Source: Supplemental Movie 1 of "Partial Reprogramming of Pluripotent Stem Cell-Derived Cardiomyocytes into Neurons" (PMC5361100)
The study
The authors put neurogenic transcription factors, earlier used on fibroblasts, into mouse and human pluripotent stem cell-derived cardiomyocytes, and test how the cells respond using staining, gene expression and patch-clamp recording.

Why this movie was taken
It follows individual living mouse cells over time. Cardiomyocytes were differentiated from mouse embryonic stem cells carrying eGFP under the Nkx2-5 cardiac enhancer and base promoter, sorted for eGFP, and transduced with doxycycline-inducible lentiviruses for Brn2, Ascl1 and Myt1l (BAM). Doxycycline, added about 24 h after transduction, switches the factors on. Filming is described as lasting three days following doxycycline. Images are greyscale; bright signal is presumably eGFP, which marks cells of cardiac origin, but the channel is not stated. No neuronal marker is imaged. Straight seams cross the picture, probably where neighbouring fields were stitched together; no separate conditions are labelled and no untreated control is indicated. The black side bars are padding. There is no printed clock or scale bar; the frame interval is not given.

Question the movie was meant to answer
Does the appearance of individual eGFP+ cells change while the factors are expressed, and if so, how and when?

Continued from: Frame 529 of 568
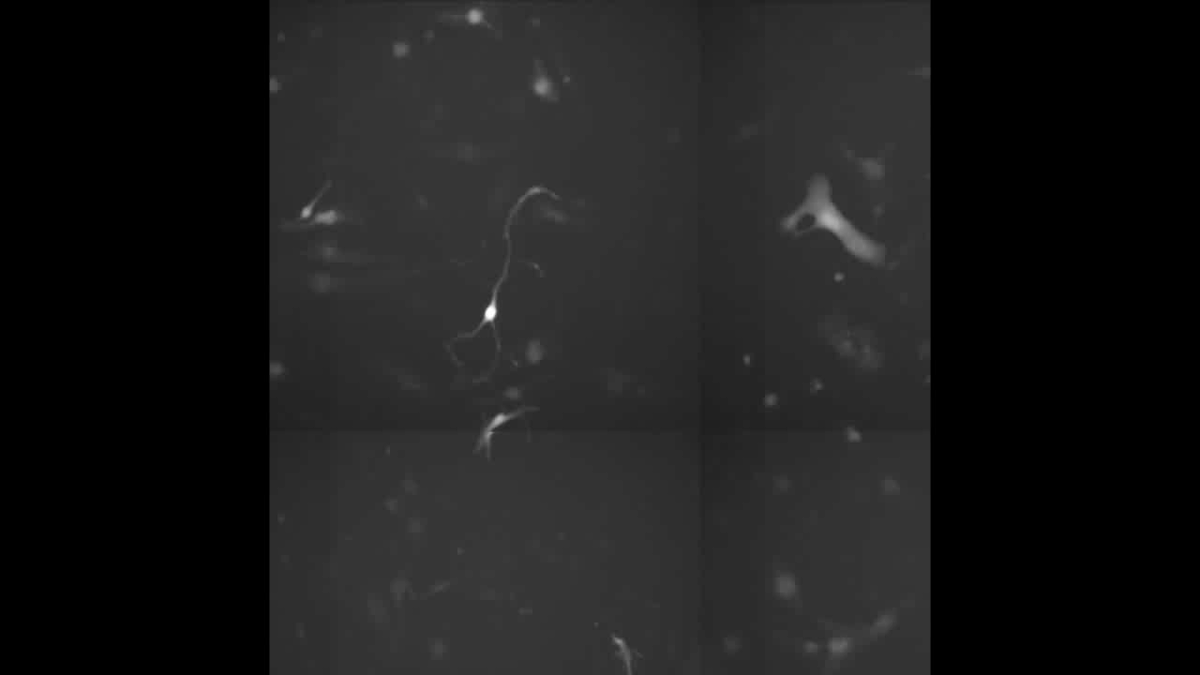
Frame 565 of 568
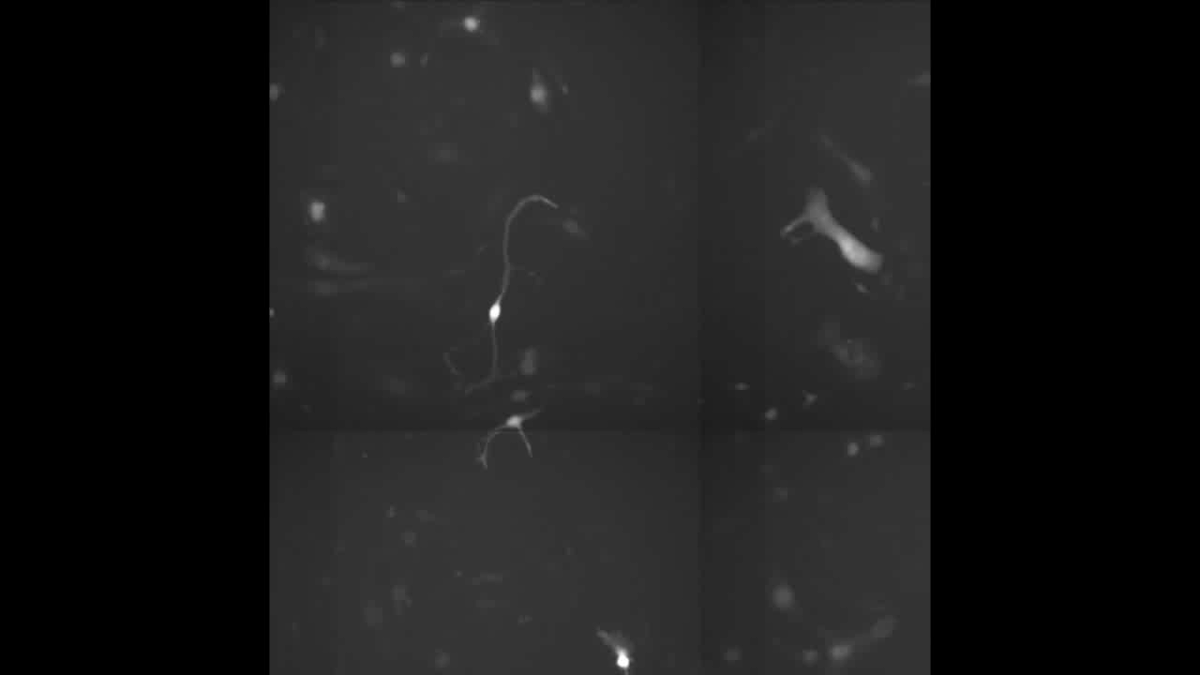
The branched cardiomyocyte ends the movie simplified toward a bipolar shape. Its cell body rises slightly from the arm junction, and by the last frame the side arm has lost its visible link to the body, leaving a faint distal piece. The upper process and lower stalk survive, probably because microtubules support them while the side arm loses cytoplasm.

The neighbour below changes most: its body dips into the bend, and the faint strand beside it brightens into a thin arm, first with a swollen tip, then the body climbs to that junction. Because the arm lies close to where an earlier one faded, refilling of a surviving strand is as likely as new growth. The cell ends with a compact body and three arms, so it joins the branched cell and the dim, one-armed cell in a process-bearing shape. The pair stays broad, but its brightest, thickest region, probably nuclear, shifts from the junction into the lower arm as the strands around the gap thin.

The second compact cell I noted leaves again, supporting migration over division, and the very bright edge cell moves back into view with its process. With even spacing this is about 72 hours. Some eGFP+ cells became process-bearing, gradually and asynchronously; without a control or neuronal marker, neither the role of BAM nor neuronal identity is established here.

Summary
Spread cardiomyocytes hold flat shapes by balancing adhesion against contractility. In this movie some lose that balance and become process-bearing while BAM is presumably expressed. Times assume even spacing over three days, with a new image only about every two hours.

By about 6 h (frame 51), the best-followed cell collapses its sheet into a bent tail. By 15 h (frame 121) it has a compact body and looped, branched processes, probably formed by thinning between anchored tips plus local protrusion. By 24 h (frame 187) its body has travelled through these processes. Between then and 29 h (frame 231) the upper process lengthens by about half, which retraction cannot explain. The body then makes repeated round trips until about 58 h (frame 457), and the cell ends nearly bipolar at 72 h (frame 565).

Its neighbour narrows into two arms, makes a thin outgrowth that fades and later reappears close to the same site, and finishes with three arms. The dim polygonal cell stays flat for a day, then contracts to a small body with one straight arm by 39 h (frame 307). The large pair only thickens into a broad Y, while its two bright peaks merge. The brightest cell rounds up by about 33 h, then extends a process. At least one small cell probably dies. Presumed eGFP stays visible in the reshaping cells, keeping their cardiac origin traceable.

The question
The movie answers this partly. Individual eGFP+ cells do change appearance: the branched cell goes from a broad polygon (frame 1) to an arbor (frame 121), then to a compact body with long, thin processes (frames 307–565). Change starts by about 6 h and is gradual, asynchronous and partly reversible. The dim polygonal cell makes a simpler change between 25 and 39 h; the neighbour reaches a compact, three-armed shape only at the end; the pair never forms a compact body with long, thin processes. Without an untreated control, BAM cannot be named as the cause, and without a neuronal marker or recording, shape cannot establish neuronal identity. Several other process-bearing cells enter from outside, so their conversion was not seen, and few cells are clear enough to follow.

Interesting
1. The cell body shuttles along its own persistent process. The shaft widened ahead of both long climbs but not at the start of the long descents, and twice the body moved away from the wider side, so swelling does not reliably predict direction. This could mean neuron-like nuclear movement or ordinary traction switching. I am confident of the movement, unsure of the mechanism. Test: image labelled nuclei, centrosomes and microtubules every few minutes while inhibiting myosin II or dynein, with uninduced cells alongside.

2. Neighbouring cells respond very differently. Unequal doses of the three factors, or different cardiac maturity, could explain this. The pair's two bright peaks steadily approach and merge by about 41 h, which would fit two nuclei in one cell, though overlapping cells are possible. I am confident of the unevenness and the merging, not the cause. Test: follow tagged factors, nuclei and a sarcomere reporter live, then stain the same cells for Tubb3.

3. The upper process persists while side branches thin and disappear, suggesting selective stabilisation. I am moderately sure, since this rests mainly on one cell, and the neighbour's arm shows that a branch can fade from view and reappear. Test: image a membrane label with a microtubule marker, then stain for stable tubulin, tau and MAP2.

